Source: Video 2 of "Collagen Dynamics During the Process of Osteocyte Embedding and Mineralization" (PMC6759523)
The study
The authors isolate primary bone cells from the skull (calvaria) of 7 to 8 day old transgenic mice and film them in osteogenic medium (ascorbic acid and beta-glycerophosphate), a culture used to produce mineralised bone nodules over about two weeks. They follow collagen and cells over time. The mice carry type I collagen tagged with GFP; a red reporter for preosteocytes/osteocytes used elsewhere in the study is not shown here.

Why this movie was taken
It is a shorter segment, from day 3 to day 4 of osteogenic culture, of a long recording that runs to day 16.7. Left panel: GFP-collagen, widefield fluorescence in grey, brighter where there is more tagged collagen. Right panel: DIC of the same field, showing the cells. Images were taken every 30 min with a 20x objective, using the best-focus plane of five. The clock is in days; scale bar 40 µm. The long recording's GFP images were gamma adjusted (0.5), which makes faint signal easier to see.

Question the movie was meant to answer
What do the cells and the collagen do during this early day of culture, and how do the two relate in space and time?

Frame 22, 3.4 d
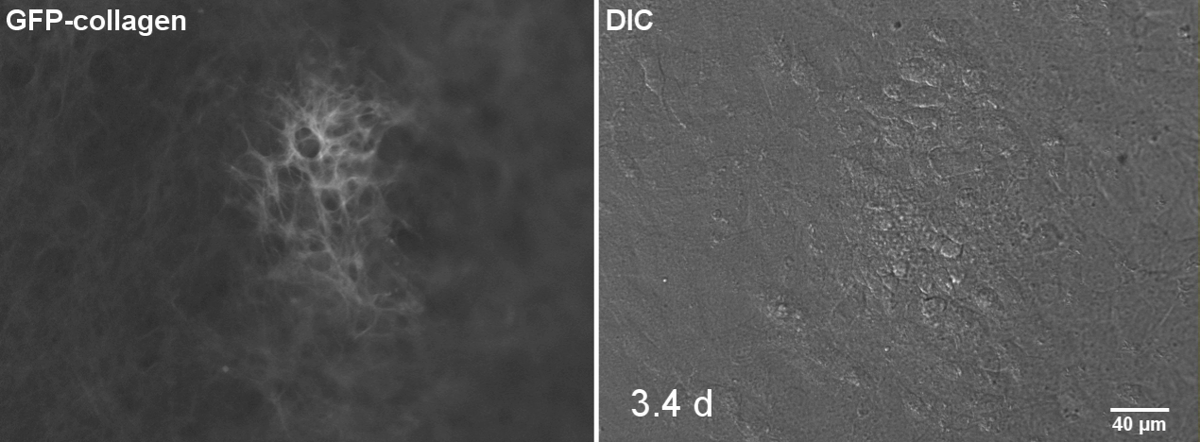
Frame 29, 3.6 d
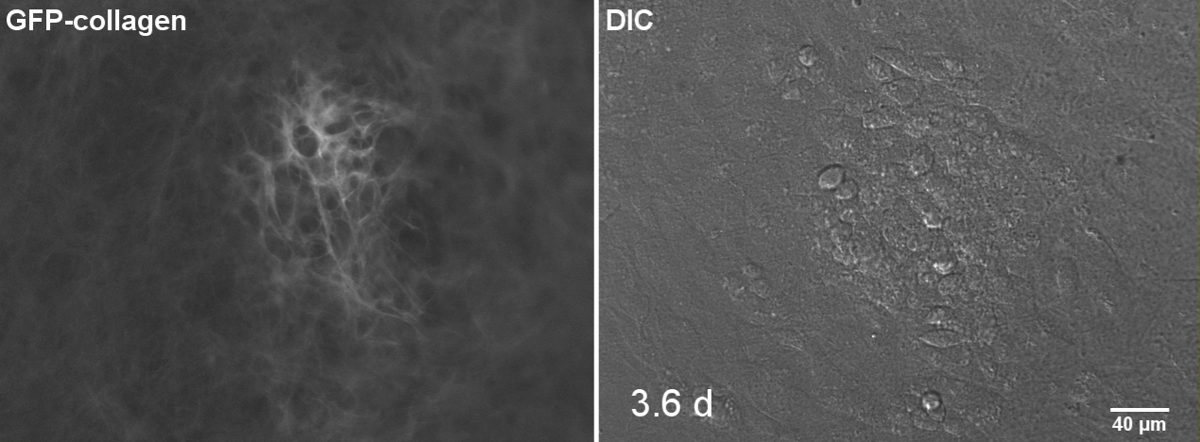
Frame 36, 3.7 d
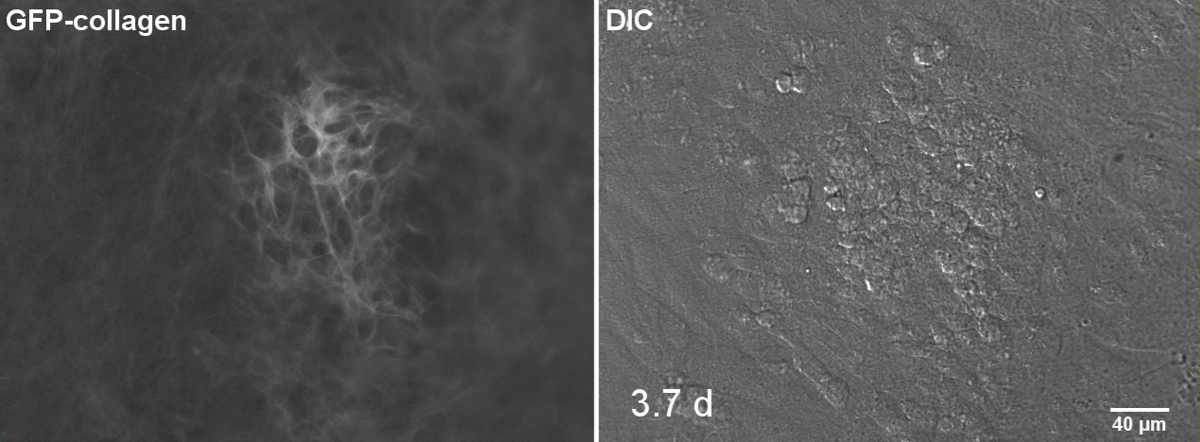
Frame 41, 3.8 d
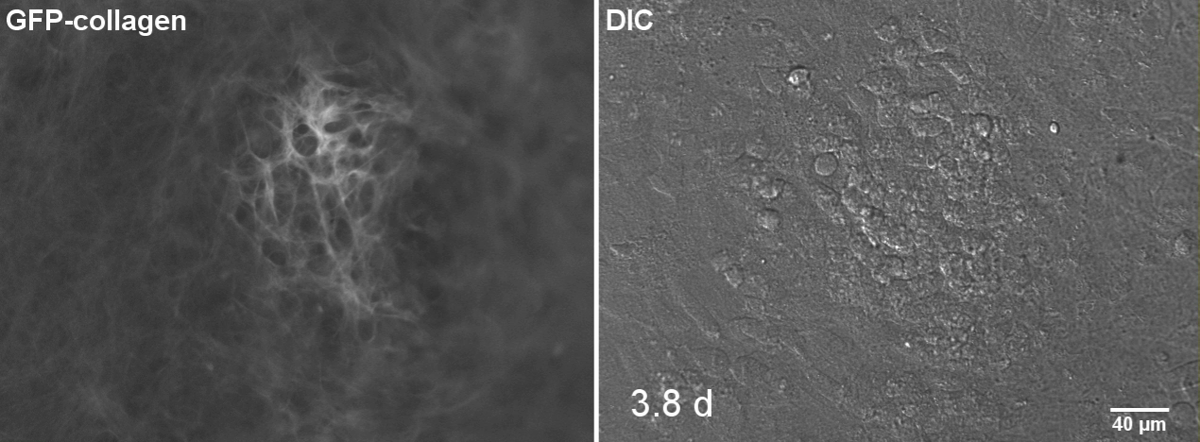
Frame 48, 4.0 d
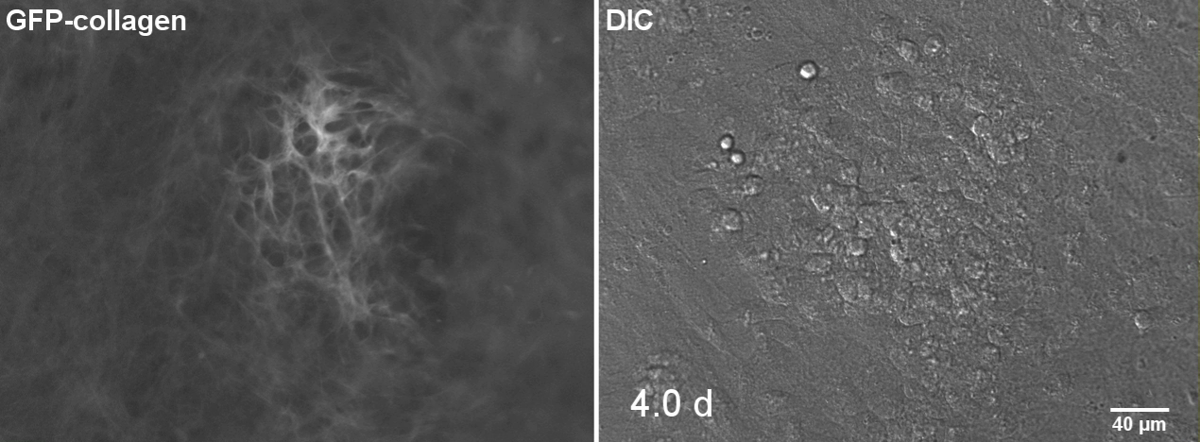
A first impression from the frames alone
Collagen keeps its bundled shape, without recoil, after the cells above it round up and pile. Seen: strands reorganise most up to about frame 29, and a long cable forms. From about frame 28 the cells in DIC become granular and rounded and pile into a mound. The cable stays straight, and the large upper space and the left-hand bundle keep their positions to the end. Established: cell traction can bundle collagen, and purely elastic tension would relax when traction falls. Inference: the network may have been set plastically by new inter-fibre contacts, added fibrils or crosslinks, or a hidden basal cell layer may still hold it. A switch from a traction phase to a frozen scaffold within about a day of culture would be an early step in fixing nodule architecture.

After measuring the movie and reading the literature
Early bone collagen slows but is not frozen
In one forming bone nodule the collagen net stretched, then moved less for most of a day without springing back, but motion rose again the next day, so it was not frozen, and whether it was set or still being pulled was never tested.

Bone-forming cells in culture gather into a focus, lay down bright collagen and pile up. The first reader saw the collagen stop rearranging, without springing back, once the cells rounded up, and suggested the net had become a fixed scaffold. No movie here relaxes the cells or blocks crosslinking, so whether the net is set or still held was not tested.

What was seen is right, in one nodule. From frame 30 to 51, 99 of 117 collagen patches could be followed; distances between them grew by a median 2.1%, and only 6% of 3358 overlapping pairs shortened by more than 3%. A 5% shrink added to the same frames was detected. The long strand grew from 94 to 111 pixels by frame 30 and to 113 by frame 51. Motion fell from about 1.7 to 0.5-0.6 µm per hour, more than noise would give.

The link to piling cells is weak. Motion declines as a ramp that starts before the mound, faint collagen to the left of the patch slows as well, and a second nodule in Video 9 slows while its cell texture hardly changes.

The quiet is also not lasting. Video 3 continues this nodule from the last frame. Motion rises again around day 4.4 to 4.9, peaking at 1.25 µm per hour; likeness to day 4.0 falls to about 0.2 in a day; the straight strand fades and bends, its lower half shortening as the upper half lengthens.

Some results go against my reading. Through day 4.9 most patches keep their spacing (115 of 117, then 91 of 117 followed; medians +0.8% and +1.1%), so the broad layout outlives the strand. Fine detail also drops in the strand and upper knot, though not in the left bundle, so defocus or new collagen on top may explain part of the loss.

Missing recoil does not show plastic setting, because no release of force was shown. Rounded osteoblasts on nodules can be very mobile, and slow lengthening fits fibres still being pulled. Partial setting remains possible, as in gels where bundles outlast traction.

The paper already describes rounding, outward stretching, constant fibril motion, continued motion in days 4-8 and stability from day 8. Its figures show the strand at day 4 and not evidently at day 5, and collagen area but not motion. What is left is a modest slowing in two nodules, with strain and partial reversal measured in one. Relaxing the cells at day 3.8 would decide its cause.

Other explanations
1. Plastic setting. For: no recoil in 3358 pairs, layout persists to d4.9, and bundles in gels can outlast force. Against: renewed motion, changing cable segments; no unloading shown. Partial set alongside reshaping about 35% (overlaps the best explanation); lasting freeze about 7%.
2. Hidden spread cells still holding the fibres. For: slow lengthening, multilayer culture. Against: not seen. About 50%, compatible with the lull; untested.
3. Slowing is imaging. Against: noise control and two independent measures. But slowing outside the patch could reflect rising signal or better focus. About 12%.
4. Cable loss is mainly defocus or overlying collagen. For: detail falls in the cable and knot. Against: left bundle stays crisp, cable bends, segment lengths change. About 30%.
5. Mounding causes the slowing. For: rho = -0.80 in frames 1-50 here, and -0.84 over the first 13 time points of Video 9. Against: trends in time can give this; rho = -0.02 in frames 51-100; decline starts earlier; outside layer slows too; Video 9 texture changes only 12.2 to 13.3. About 10%.

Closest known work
Nearest: PMC6759523 (opened), the source; it describes expansion, constant motion and later stability, but does not measure a lull.
PMC5635002 (opened): cancer-cell pairs in collagen gel; permanent bundles after cytochalasin D rise with age to nearly one. Same: bundles can outlast traction. Differs: force truly removed, no new collagen.
PMC9664540 (opened): calvarial nodules; cuboidal osteoblasts on matrix bleb and are highly mobile. Rounded need not mean inactive. No fibre tracking in the passages read.
PMC6472805, PMC8115695: abstracts only.
Left as new: only the measured slowing (2 nodules) and its timing, strain and partial reversal (1 nodule).

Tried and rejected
Drift, repeated frames and brightness. Step at frame 29: worse than a line. Static-noise control. Imposed-shrink control: detected. Mound as cause: not supported. My earlier statement that the upper knot stayed sharp is withdrawn: its fine detail fell by nearly half. My earlier use of the cable as if it stood for the whole net is narrowed: most patches keep their spacing. Cable-bottom match falls to 0.59 at frame 86. A check gave no output and was split into checks.

